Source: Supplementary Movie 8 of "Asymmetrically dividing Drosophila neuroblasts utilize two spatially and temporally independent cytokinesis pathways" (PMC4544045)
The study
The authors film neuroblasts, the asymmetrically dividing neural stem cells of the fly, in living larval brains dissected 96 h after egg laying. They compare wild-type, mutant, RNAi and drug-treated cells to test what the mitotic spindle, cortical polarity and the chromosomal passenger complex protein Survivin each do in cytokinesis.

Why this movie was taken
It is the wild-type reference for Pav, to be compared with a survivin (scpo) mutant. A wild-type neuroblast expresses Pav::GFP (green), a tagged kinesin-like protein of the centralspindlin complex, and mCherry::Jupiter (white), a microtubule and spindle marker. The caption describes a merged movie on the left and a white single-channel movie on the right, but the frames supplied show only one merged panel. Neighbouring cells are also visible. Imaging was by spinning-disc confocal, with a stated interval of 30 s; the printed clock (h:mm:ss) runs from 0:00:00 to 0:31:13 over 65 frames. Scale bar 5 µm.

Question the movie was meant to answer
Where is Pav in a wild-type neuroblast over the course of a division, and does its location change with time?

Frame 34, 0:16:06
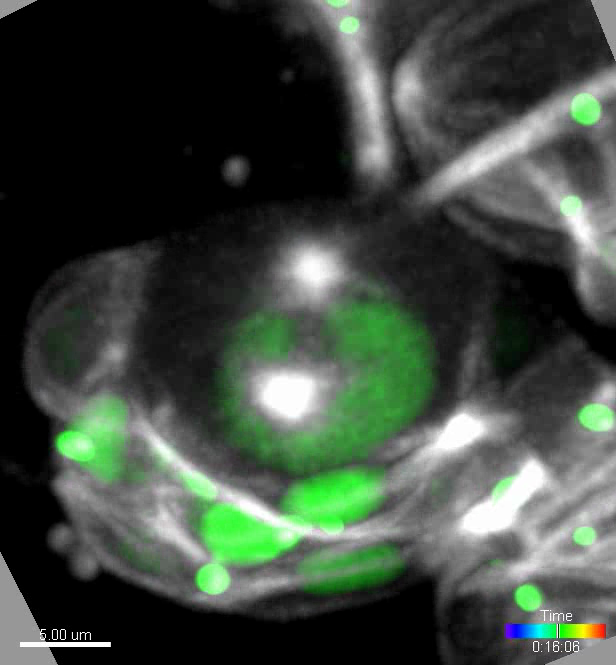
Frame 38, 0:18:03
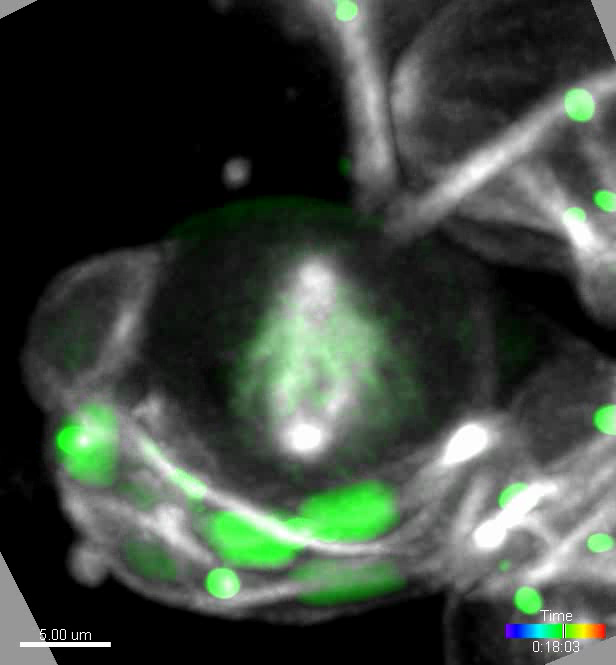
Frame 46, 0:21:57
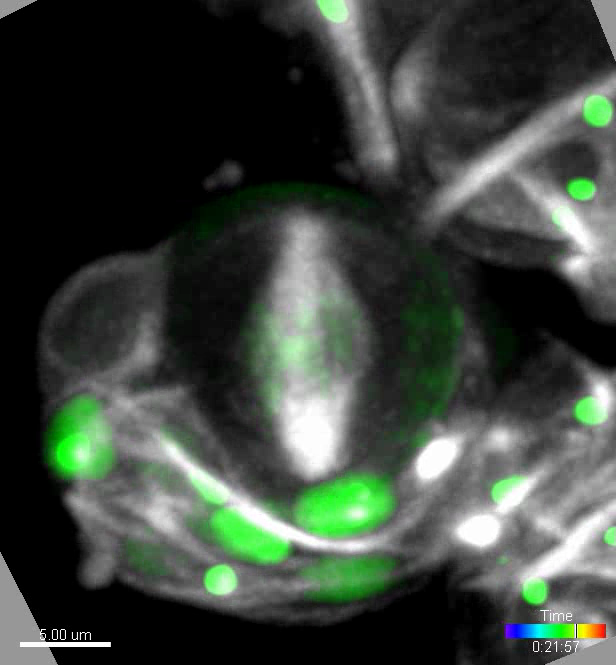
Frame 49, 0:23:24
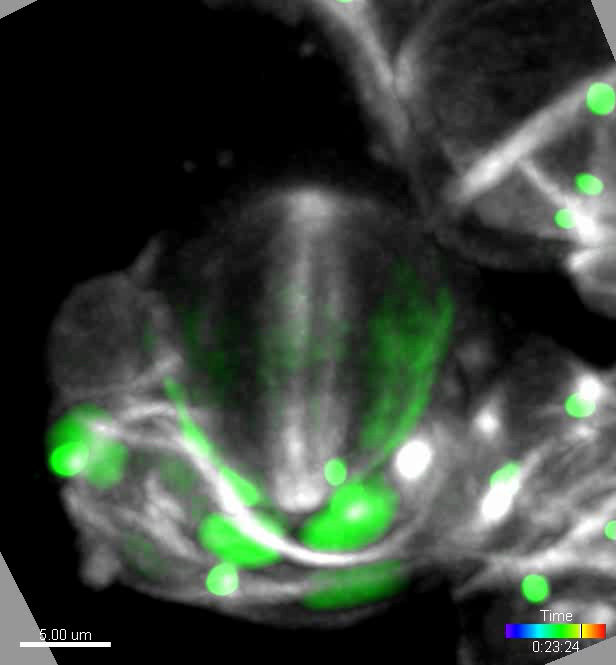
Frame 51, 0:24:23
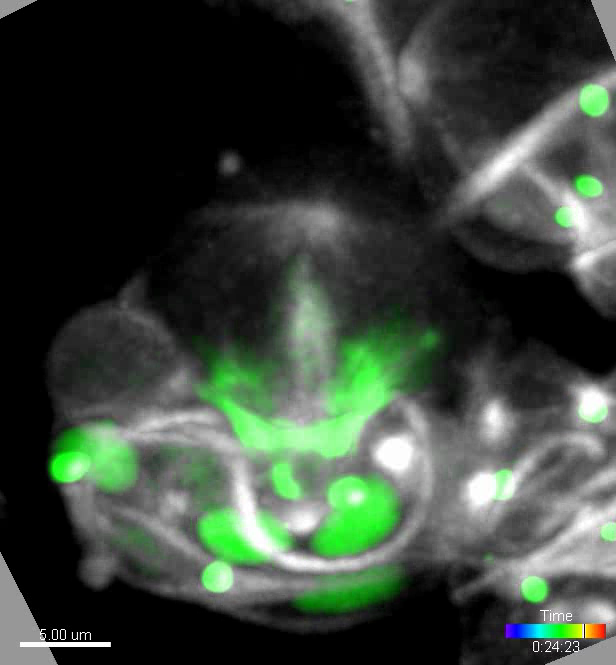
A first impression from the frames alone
Pav marks the apical cortex as soon as the nucleus opens, then clears at anaphase. Seen: a faint Pav crescent lies on the apical cortex at 16:35, the first frame after nuclear Pav drops. It is still there at 21:57 and 22:26 and gone at 22:55, while lateral Pav strengthens. Established: centralspindlin is best known from the anaphase midzone and furrow, Cdk1 holds back its cortical and midzone work before anaphase, and myosin leaves the neuroblast apical cortex soon after anaphase onset. Inference: the apical cortex already carries a binding site, either polarity-dependent or actomyosin, and nuclear release is the only step Pav waits for. Clearing would then be a cell-cycle-triggered release. The apical pool could instead be a passive readout of apical myosin.

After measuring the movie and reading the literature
Pav coats the cell edge before anaphase
When one fly neural stem cell's nucleus opens, the division protein Pav appears at its edge and later leaves the top, but how strongly it favours the top is uncertain because the colour merge hides dim Pav, and Pav at the edge before anaphase was already known.

What cannot be tested comes first. No movie shows Pav with myosin, a polarity protein or a membrane marker, and only a merge of this cell is available, so what holds Pav at the cortex is unknown.

Centralspindlin is usually described as an anaphase complex. Here its kinesin, Pav, appears on the apical edge of 1 of 1 wild-type neuroblast at nuclear opening. Apical green excess is near zero in frames 29-34 and 18.6 at frame 35, in the same 30 s step in which nuclear Pav halves. It holds at 19-29, then is 3.6 at frame 48.

Its restriction to the apical edge is uncertain. The merge behaves as a maximum, hiding Pav wherever Jupiter is brighter. Apical Jupiter is 0-5 in frames 36-47, but 35 or more basally. On the right, where Jupiter is about 20-30, Pav shows from frame 42 and matches or exceeds the apical rim (43-50 against 30-40). One measurement goes the other way: at the left edge, where least masked, Pav can be at most 16-23, below the apical 31-40, so some real bias is possible. In the published single-channel series (1 of 1 wild type, by eye) metaphase Pav is a continuous ring, no brighter apically.

The stated clearing time is not secure. Jupiter fills the apical rim at frame 48, and only by frames 50-51 does the upper bound on Pav fall clearly below its metaphase level. Apical loss itself is supported by the figure's 20:00 panel.

Myosin offers a likely but untested explanation. Apical myosin is lost in 2 of 2 movies opened. In Movie 4 it falls from 41.5 to 4.7 over frames 12-15 as lateral signal rises to 76; in Movie 1 it is lost after anaphase onset. Metaphase apical bias varies: clear in Movie 4, absent by eye in Movie 1. In Movie 4 myosin is already apical in the first frames, when the centrosomes are still apart without a spindle, whereas Pav arrives on nuclear opening. Inference: released Pav joins an existing cortex and is then redistributed with, or like, myosin. Membrane folding could contribute. The scpo Pav movie, 1 cell, was uninformative.

The source text passages discuss only furrow and central-spindle Pav, though Supplementary Fig. 5a shows the ring. The same group later wrote that Pav is 'already localized at the neuroblast cortex by metaphase (similar to Myosin)', citing their 2010 paper, which I could not open. Only the tight timing to nuclear opening, in one cell, remains as possibly new. An apical-specific binding site is neither shown nor excluded.

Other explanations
(1) Strong true apical enrichment of Pav through polarity proteins or apical actomyosin. For: left edge dimmer than apical; Movie 4 myosin apically biased; apical actin/myosin enrichment by metaphase documented (PMC8641948). Against: Supp Fig 5a ring; right edge as bright from frame 42. About 25%.
(2) Passive readout of apical membrane features, polarised to metaphase and dispersed in anaphase (PMC8174105). For: matching timetable. Against: lateral Pav rises far above its metaphase level. No membrane marker. About 15% as a contributor, overlapping the others.
(3) Compression, bleed-through or camera-offset artefact as the whole cause. For: blocky chroma; green lies about 10 px (0.5 um) outside the grey edge. Against: independent single-channel rim; onset with nuclear loss. Under 5%.
(4) Overlying cell. Against: follows this neuroblast's edge and cycle. Under 3%.
(5) Free cytosolic Pav seen at a Jupiter-poor edge. For: nuclear release. Against: figure rim is brighter than its cytoplasm. About 5%.

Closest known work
Nearest: PMC5680339 (Roubinet 2017; opened at passages): cites 'our earlier observation, showing that the centralspindlin component Pav is already localized at the neuroblast cortex by metaphase (similar to Myosin)', ref. 52 = Cabernard, Prehoda and Doe 2010, Nature. Same: pre-anaphase cortical Pav like myosin; apical myosin clearing at anaphase. Differs: images Tum::Venus, described from anaphase onwards; no timing of Pav to nuclear opening in the passages read. Cabernard 2010 was not found by the search and not opened, so it may already show the onset.
PMC8641948 (opened at passages): apical actomyosin flow from near NEB, reversing at anaphase; no Pav in passages returned.
PMC8174105 (opened at passages): membrane polarity cycle; no Pav in passages returned.
PMC10238489 (opened at passages): RacGAP50C at midzone and furrow. It cites Thomas 2021 Cell Rep, not opened.
PMC10331462 (abstract only): SCAR/Arp2/3 loss delays apical myosin clearance.
Left as new: only the one-frame (about 30 s) link between nuclear opening and cortical Pav, in 1 cell.

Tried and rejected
Scpo Pav movie as a control: too dim, spindle abnormal, uninformative. Frame 48 as the exact clearing time: Jupiter fills the rim in that frame. Camera offset as the whole cause: the single-channel figure shows a real ring. My first reading, that masking alone explains the apical look, is withdrawn: the left edge is dark enough to limit Pav there. Cortex:cytoplasm ratios cannot be measured from this merge. The published ring was judged by eye; its pixels were not available to the script.

